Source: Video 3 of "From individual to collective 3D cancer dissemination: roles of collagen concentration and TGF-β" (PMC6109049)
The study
The authors embed H1299 cells (a human metastatic non-small cell lung cancer line) in 3D collagen type I gels inside PDMS microfluidic devices, and test how collagen concentration (2.5, 4 or 6 mg/mL) and the growth factor TGF-β affect cell behaviour.

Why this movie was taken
It is one of three (Videos 1 to 3) cited together for single-cell migration at different collagen concentrations. By order it is probably the 6 mg/mL gel without TGF-β, but no caption or label confirms this. Imaging is phase contrast, with no fluorescent marker. The single view shows the central gel channel holding the cells, bordered by two rows of posts, with a media channel above and below. The focal plane is mid-height in the device. The methods give one image every 20 min for 24 h, with tracking starting about 24 h after seeding; many movie frames are repeats (about 71 distinct). No clock or scale bar is visible in the frames supplied.

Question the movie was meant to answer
How do individual cells in this gel behave over time, and how much, if at all, do they move?

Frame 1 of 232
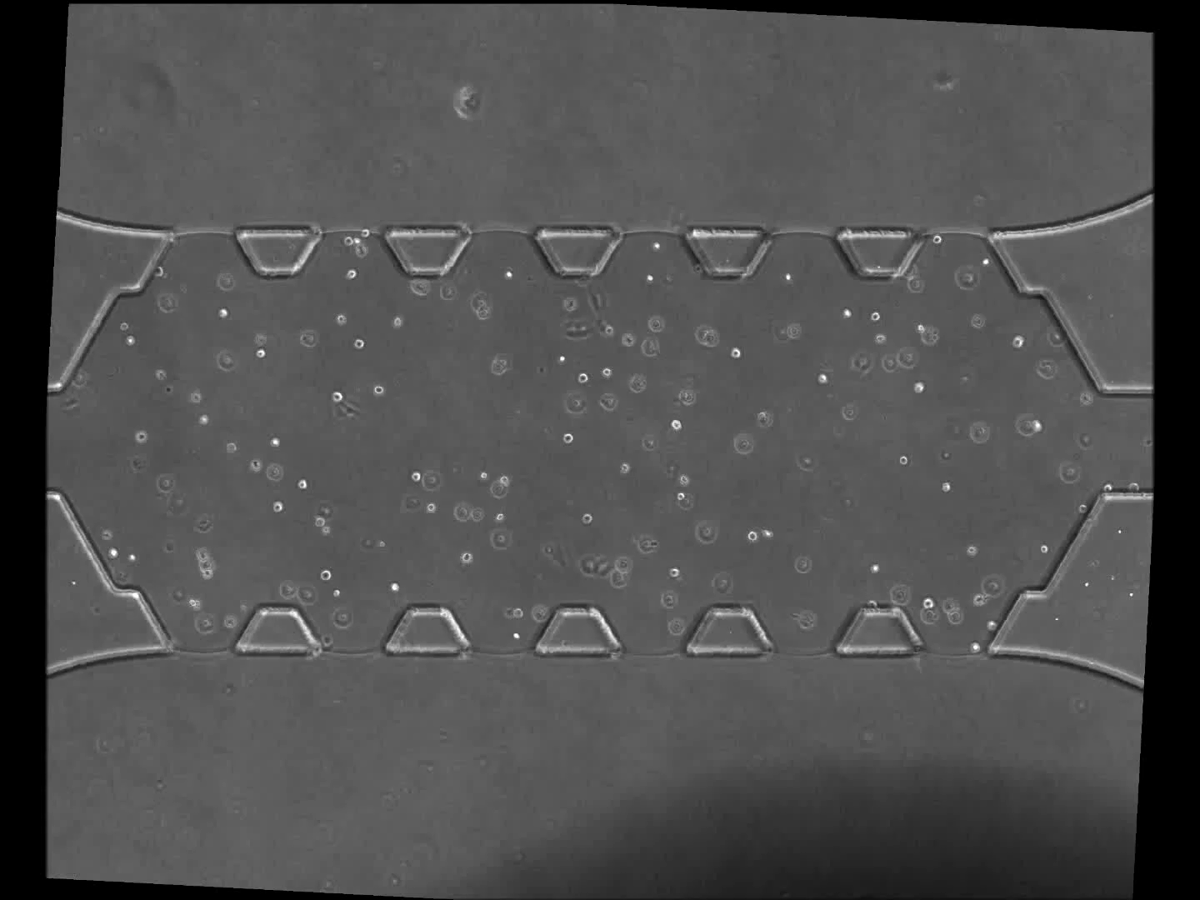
Single H1299 lung cancer cells sit inside a collagen I gel, a mesh of fibrils that serves as both foothold and barrier. In other 3D matrices, a cell moves by gripping fibrils through integrins, pushing out actin-driven protrusions and pulling its body forward with actomyosin. Where pores are smaller than its nucleus, it must deform, push fibrils aside or cut them with matrix metalloproteinases such as MT1-MMP. More collagen generally means smaller pores and a stiffer mesh, so the movie tests whether these cells can still move, probably at 6 mg/mL without TGF-β. Medium in the flanking channels feeds them by diffusion through the gel, whose edges hold as smooth menisci between the posts.

About a day after seeding, if filming began with tracking, the cells are dispersed and mostly solitary, and most look round with no clear protrusion. A few near the posts are elongated or sit in twos and threes, which could be spreading cells, recent daughters or neighbours seeded together. The cells lie at different depths, so wide rings are probably defocused cells and fine protrusions could be missed. Almost none are in the media channels, so there is no clear sign of escape from the gel. One frame cannot separate confined cells from resting or dying ones.

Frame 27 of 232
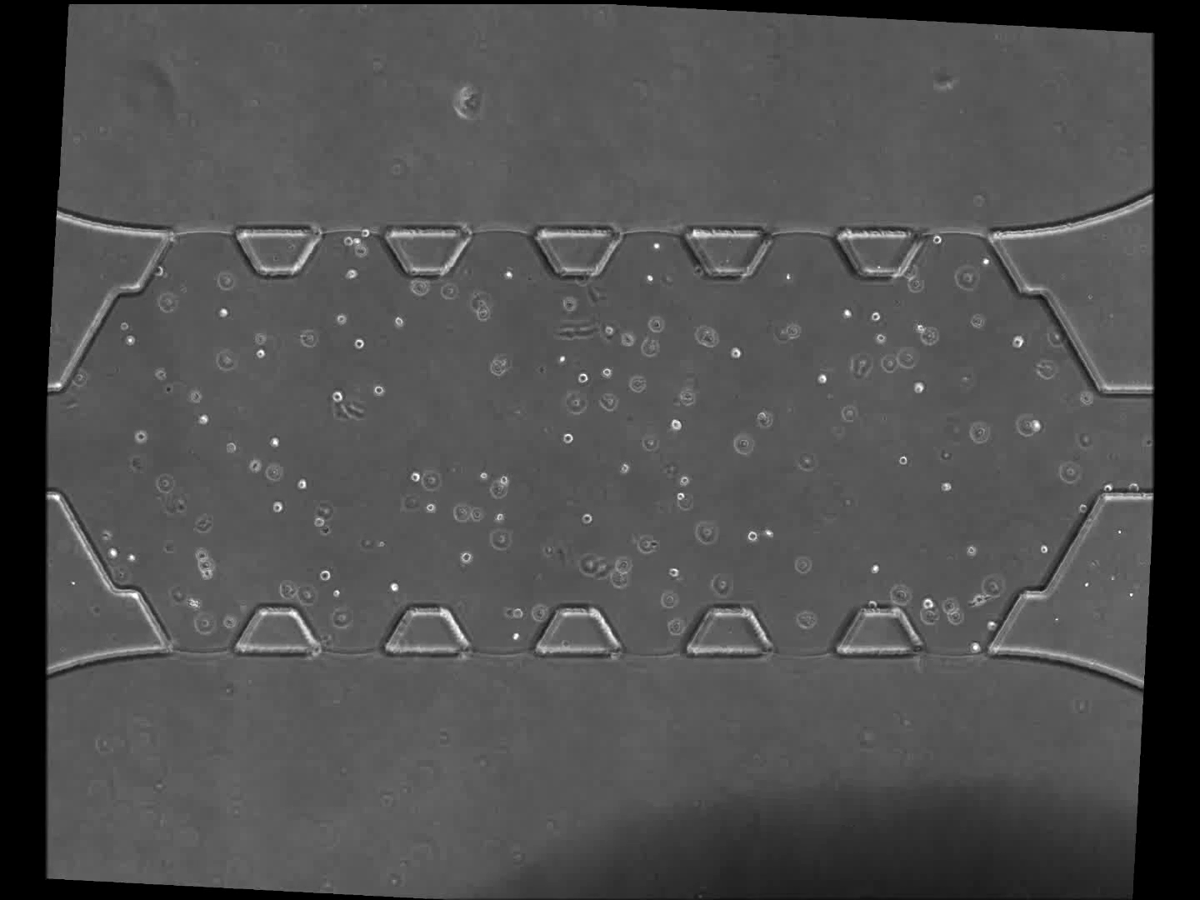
Over roughly the first three hours, if frames are spread evenly across the 24 h, the population splits in behaviour: most H1299 cells stay round and hold their positions, while a small elongated minority remodels its shape. Near the lower right wall, a cell beside a rounded group stretches into a spindle by the end of the interval. Below the middle upper post, an elongated body with two lobes lengthens until a notch marks two segments lying in line. It is either two overlapping cells starting to slide apart or one cell dividing along its length; some cancer cells in collagen stay elongated through mitosis (PMC4872764). A steep neighbour above it draws in its lower process, so extension and retraction run side by side. The elongated cells beside the bright round cell in the left half of the gel become longer and more distinct.

Such elongation probably reflects actin-driven protrusion and integrin grip on fibrils, though a cell tilting into the focal plane could look similar. The still neighbours argue against bulk gel drift. Round cells may be confined by small pores, weakly polarised or dying; stillness alone cannot tell which. No cell clearly crosses into the media channels, so movement so far is local probing rather than sustained invasion.

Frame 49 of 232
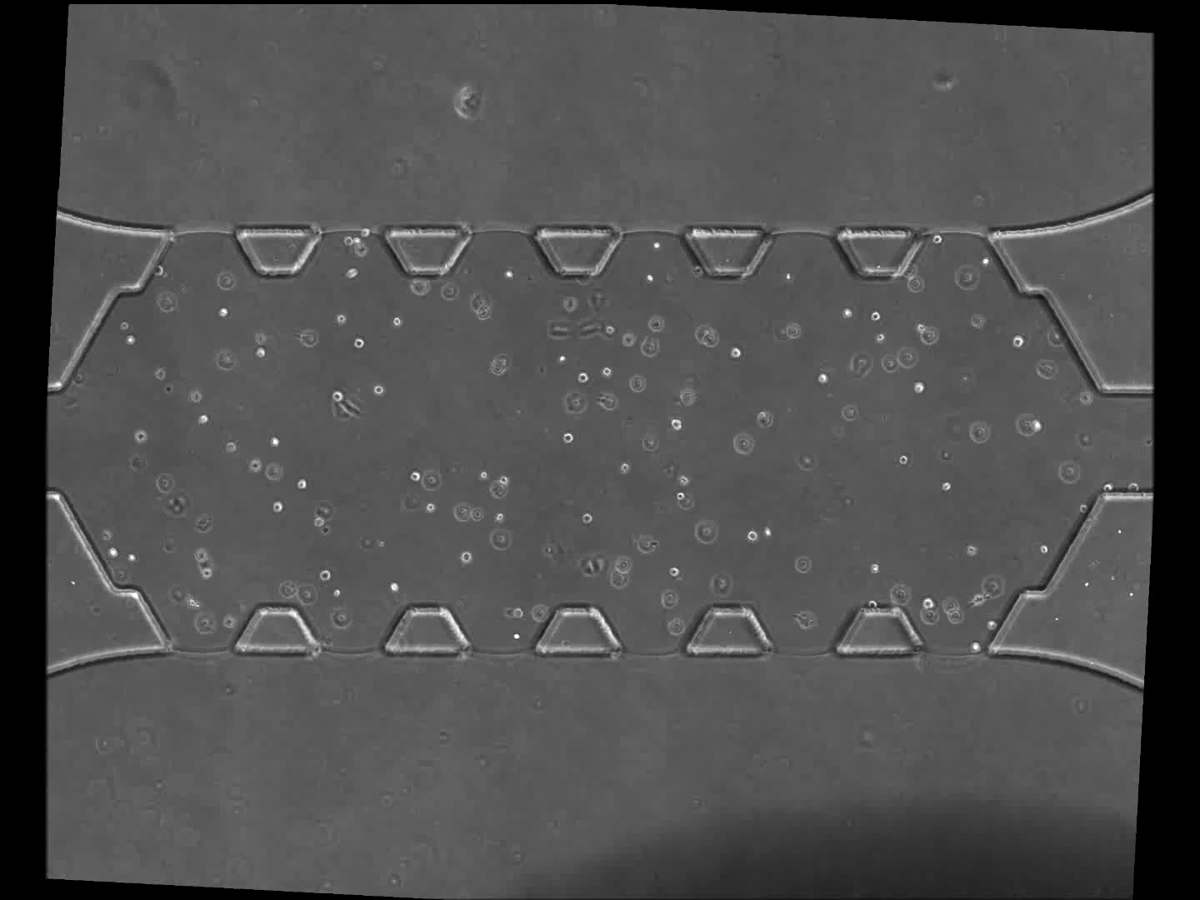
The mobile minority keeps remodelling over roughly the next two hours, while most H1299 cells hold their places. Below the middle upper post, the two segments in line part early in the interval into two separate elongated cells, end to end, and the distance between their centres then grows to nearly twice its starting value. Each cell has moved well under its own length, so this is a short shift, in keeping with traction along a shared track, perhaps aligned fibrils or a path opened by pulling or proteolysis, though neither is visible here. Daughters separating after an elongated division would look much the same.

Between the two rightmost lower posts, the round cell, which bore a short process at the very start, again takes on a ragged outline: spikes appear on one side and then a point on the other. A stationary cell can thus renew its protrusions and change their direction without travelling. A change in depth could contribute. The spindle near the lower right wall keeps its shape but barely advances, showing that elongation alone does not produce migration. Neighbouring round cells stay put, so the gel is not carrying cells along, and none clearly leaves it.

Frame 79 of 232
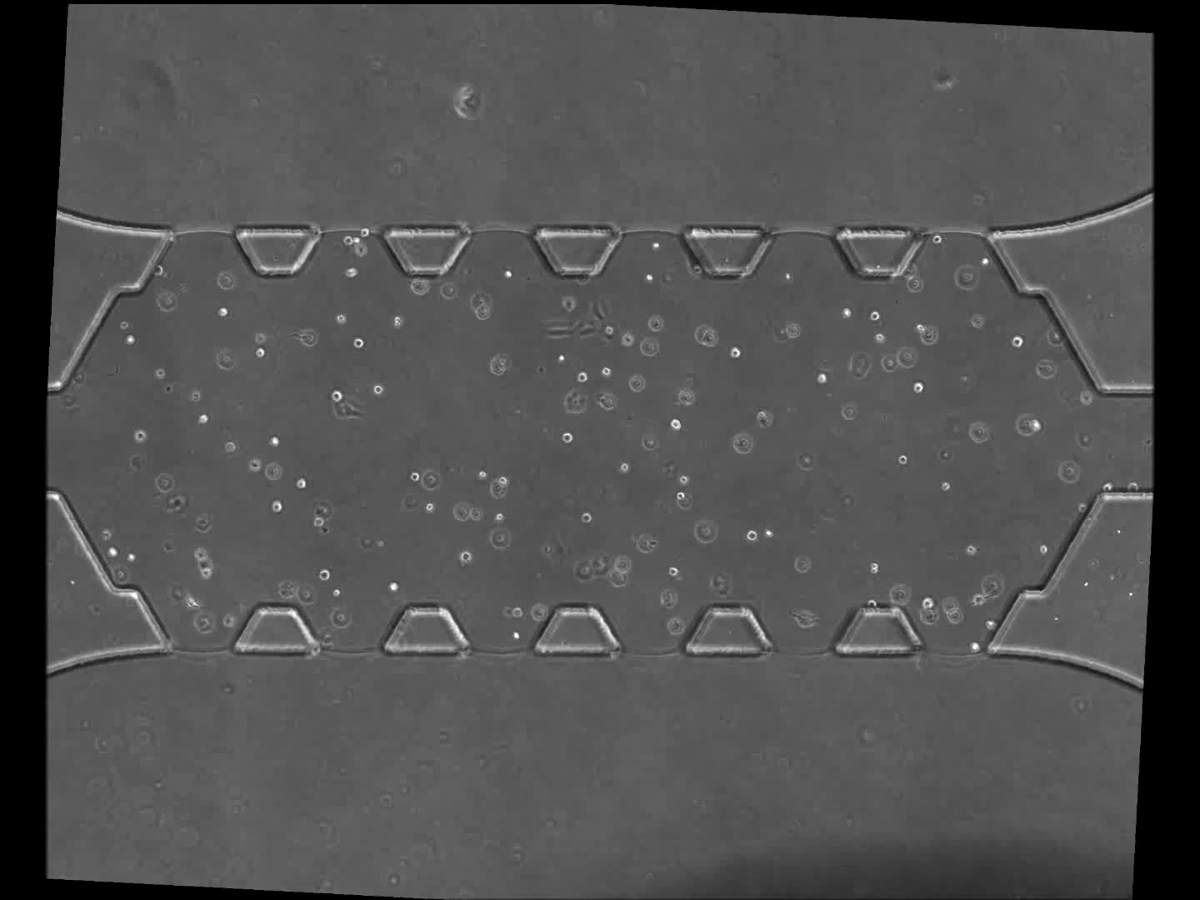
The mobile minority now shows that elongation is reversible, while most H1299 cells stay round and in place over about three more hours. Beside the bright round cell in the left half of the gel, the elongated cell shortens into a compact body, early in the interval, without travelling away, and later regrows a thin tail. It has probably lost grip on the fibrils and contracted, so protrusion there did not become migration, although tilting out of the focal plane could look similar.

Below the middle upper post, the end-to-end cells move little further, while the neighbour above stretches steeply toward them, so activity continues locally but the earlier shift does not persist. Above the middle lower post, two closely pressed lobes, present side by side since the first frame, begin to part into two rounded outlines. They are therefore probably two adjoining cells, perhaps recent daughters, rather than one cell dividing now.

The ragged cell between the rightmost lower posts keeps its position while its process lengthens, favouring real but anchored spreading. The spindle near the lower right wall also stays put, but draws most of its long process in about midway, another reversal.

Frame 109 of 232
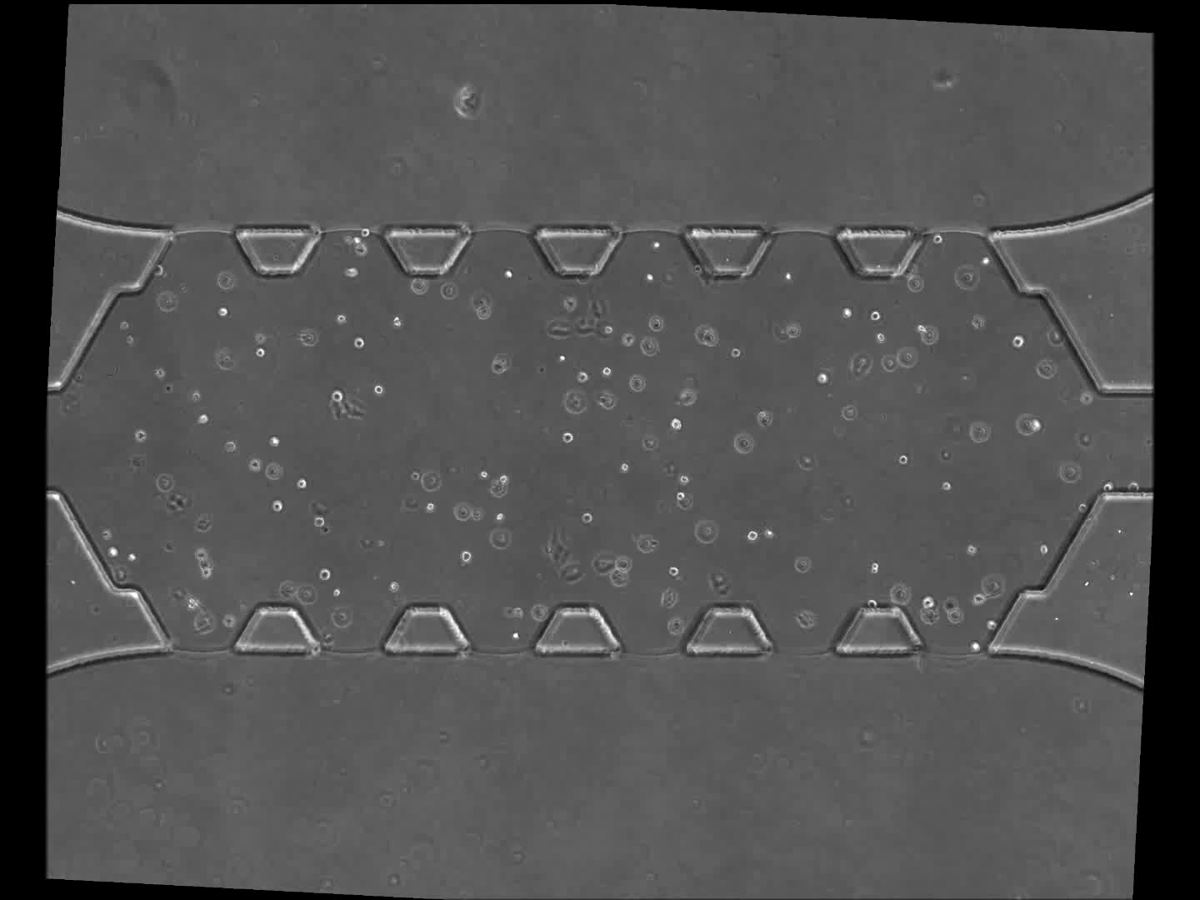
The active sites keep changing one by one, while most H1299 cells stay round and in place for about three more hours. Between the two rightmost lower posts, the ragged cell holds its long process for about half the interval, then draws it in without changing position, though short spikes remain. It probably released one fibril grip and contracted; a focus shift could contribute. Its spreading therefore produced no net migration.

Beneath the middle upper post, the end-to-end cells become shorter and thicker late on. Above the middle lower post, the two rounded cells move apart until a clear gap lies between them, and at the end another cell beside them stretches obliquely into the gel. Beside the bright round cell in the left half, the compact body gives way to two or more short, side-by-side lobes, possibly from division or from renewed protrusion. The spindle near the lower right wall loses the last of its process and ends compact.

One bright, round cell in the upper right of the gel loses its halo within a single imaging step early on and leaves a faint remnant on the same spot, while its neighbours look unchanged. That suggests lysis, so some round cells are probably dying; leaving the focal plane is less likely. Activity thus comes and goes locally; whether small pores limit it remains a guess.

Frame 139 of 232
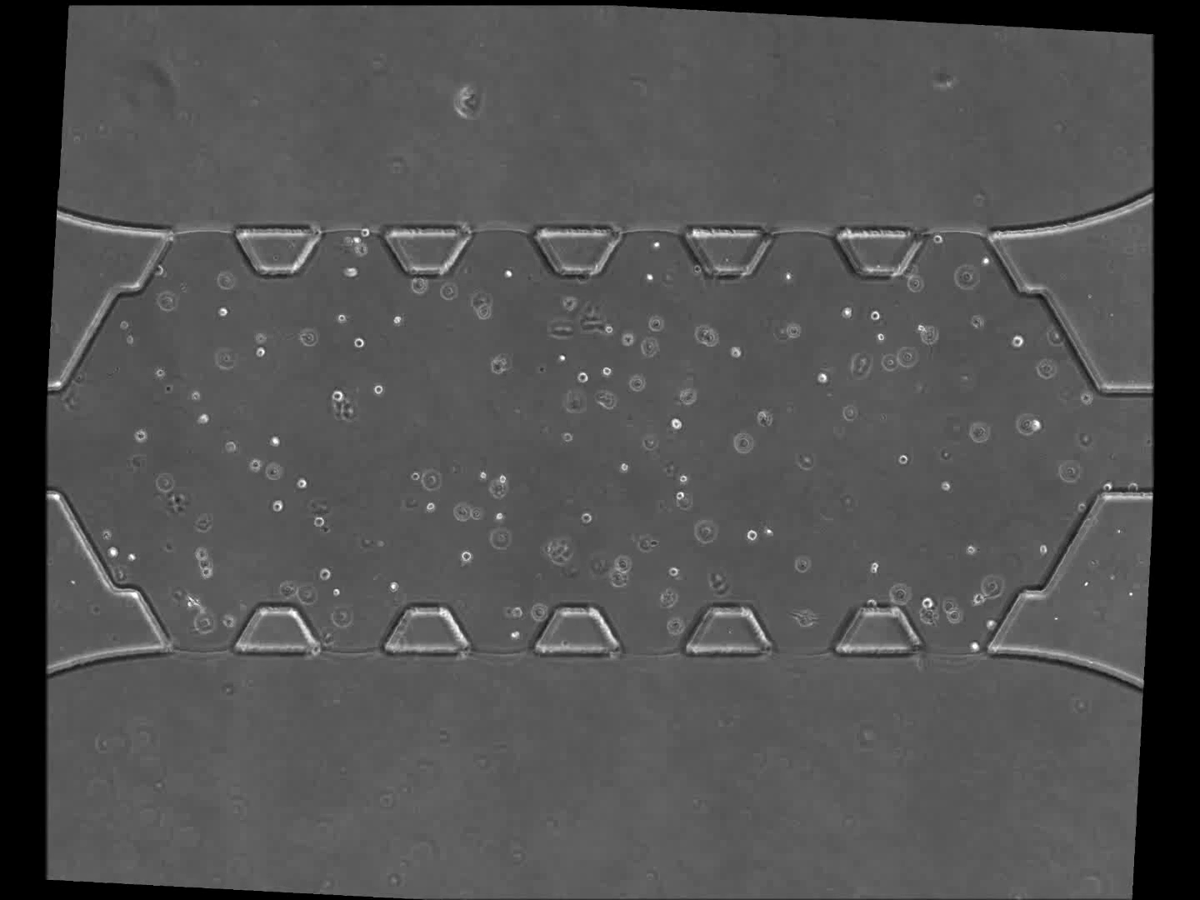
A cell above the middle lower post probably enters mitosis during these three hours, while most others stay round and in place. The obliquely stretched cell draws in within about one imaging step, early in the interval, and becomes a smooth sphere with a single bright core. It holds that form for nearly two hours, then turns lobed at the very end. Plain loss of grip could round a cell, but the smooth outline, its duration and the final lobes favour division. The two rounded cells below it fade late on, probably leaving the focal plane.

Between the two rightmost lower posts, the cell that had drawn in stays short at first, then regains a ragged, pointed outline in the second half, in the same place. Renewed spreading with no daughters weakens mitotic rounding as the cause there and shows the cell is alive; it probably let go of its fibrils and gripped them again. Beside the bright round cell in the left half, one lobe rounds up and the group then narrows. Below the middle upper post, the steep neighbour stretches, then collapses onto the right-hand elongated cell at the end.

Near the lower left wall, a bright cell lengthens into a spindle toward a ringed neighbour. Because cells change out of step, a gel-wide trigger or focus drift is unlikely.

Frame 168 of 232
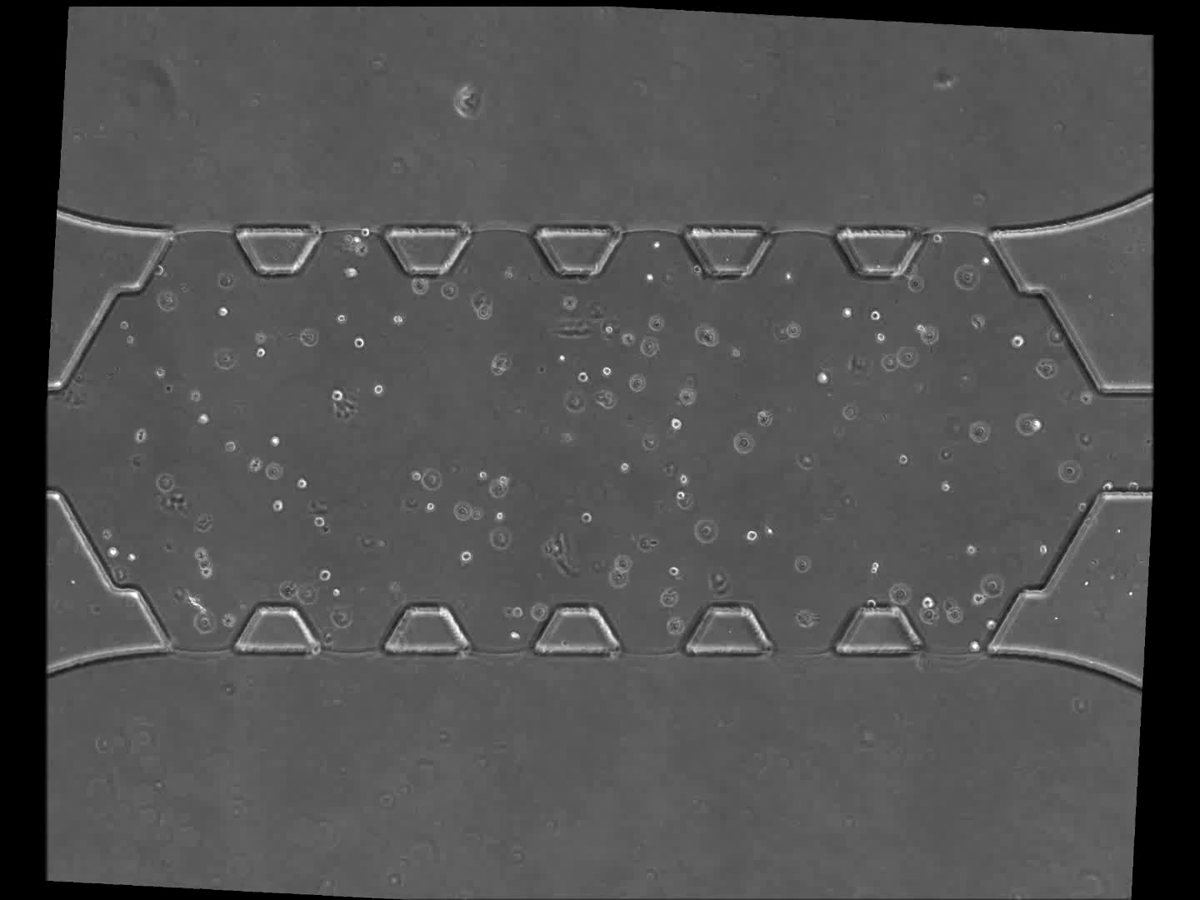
The rounded cell above the middle lower post probably completes division over about three more hours, while most H1299 cells stay round and in place. Its lobed sphere resolves into two stacked bodies within the first third, and by mid-interval these have stretched into two oblique spindles, which keep that form to the end. Two likely daughters thus spread at once near the site where they formed; their axis is close to the one their parent held before rounding, perhaps because it had already aligned fibrils there, though no fibrils are visible. Without a nuclear label, two cells that had been packed together cannot be excluded.

Below the middle upper post, the left and right elongated cells close their gap before mid-interval and form one continuous line, undoing their earlier separation, while their neighbour becomes a separate compact body above them. Between the two rightmost lower posts, the ragged cell draws in before mid-interval and stays mostly compact, again without visible daughters, favouring repeated loss of grip over division.

Two bright, round cells, far apart in the gel, abruptly lose their halos and leave faint remnants in place, in keeping with death. In the upper right, an oval ringed cell turns dark and irregular only at the end; early spreading or a depth change could explain this.

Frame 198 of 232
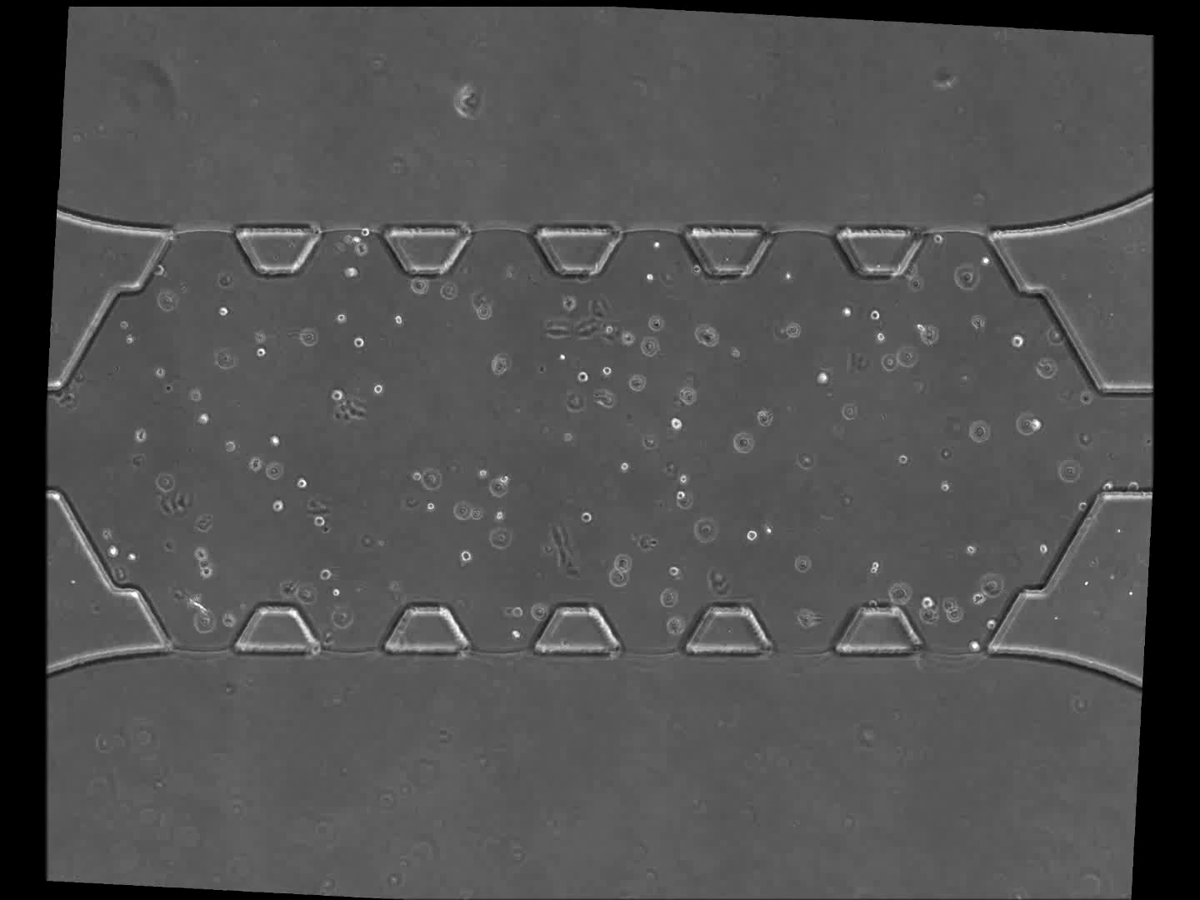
The mobile H1299 minority makes another burst of local movement over about three more hours, while most cells stay round and in place. Below the middle upper post, the continuous line holds until the last half hour or so, when its elongated cells slide apart again and lie end to end with a gap, while their neighbour above re-extends as a steep spindle. That reverses their earlier closing, so short displacement along a shared axis recurs without escape. Probably actomyosin pulls these cells along a path already aligned or opened.

Between the two rightmost lower posts, the cell spreads briefly near the start, draws in through mid-interval, then spreads again at the end. These repeated, reversible bouts favour short-lived grip over division. Beside the bright round cell in the left half, the compact group opens late into three or four lobes and an oblique spindle; whether these are one cell's protrusions or daughters remains unclear. Above the middle lower post, the two likely daughters remain spindles and lie nearly in line. The spindle near the lower left wall persists without advancing.

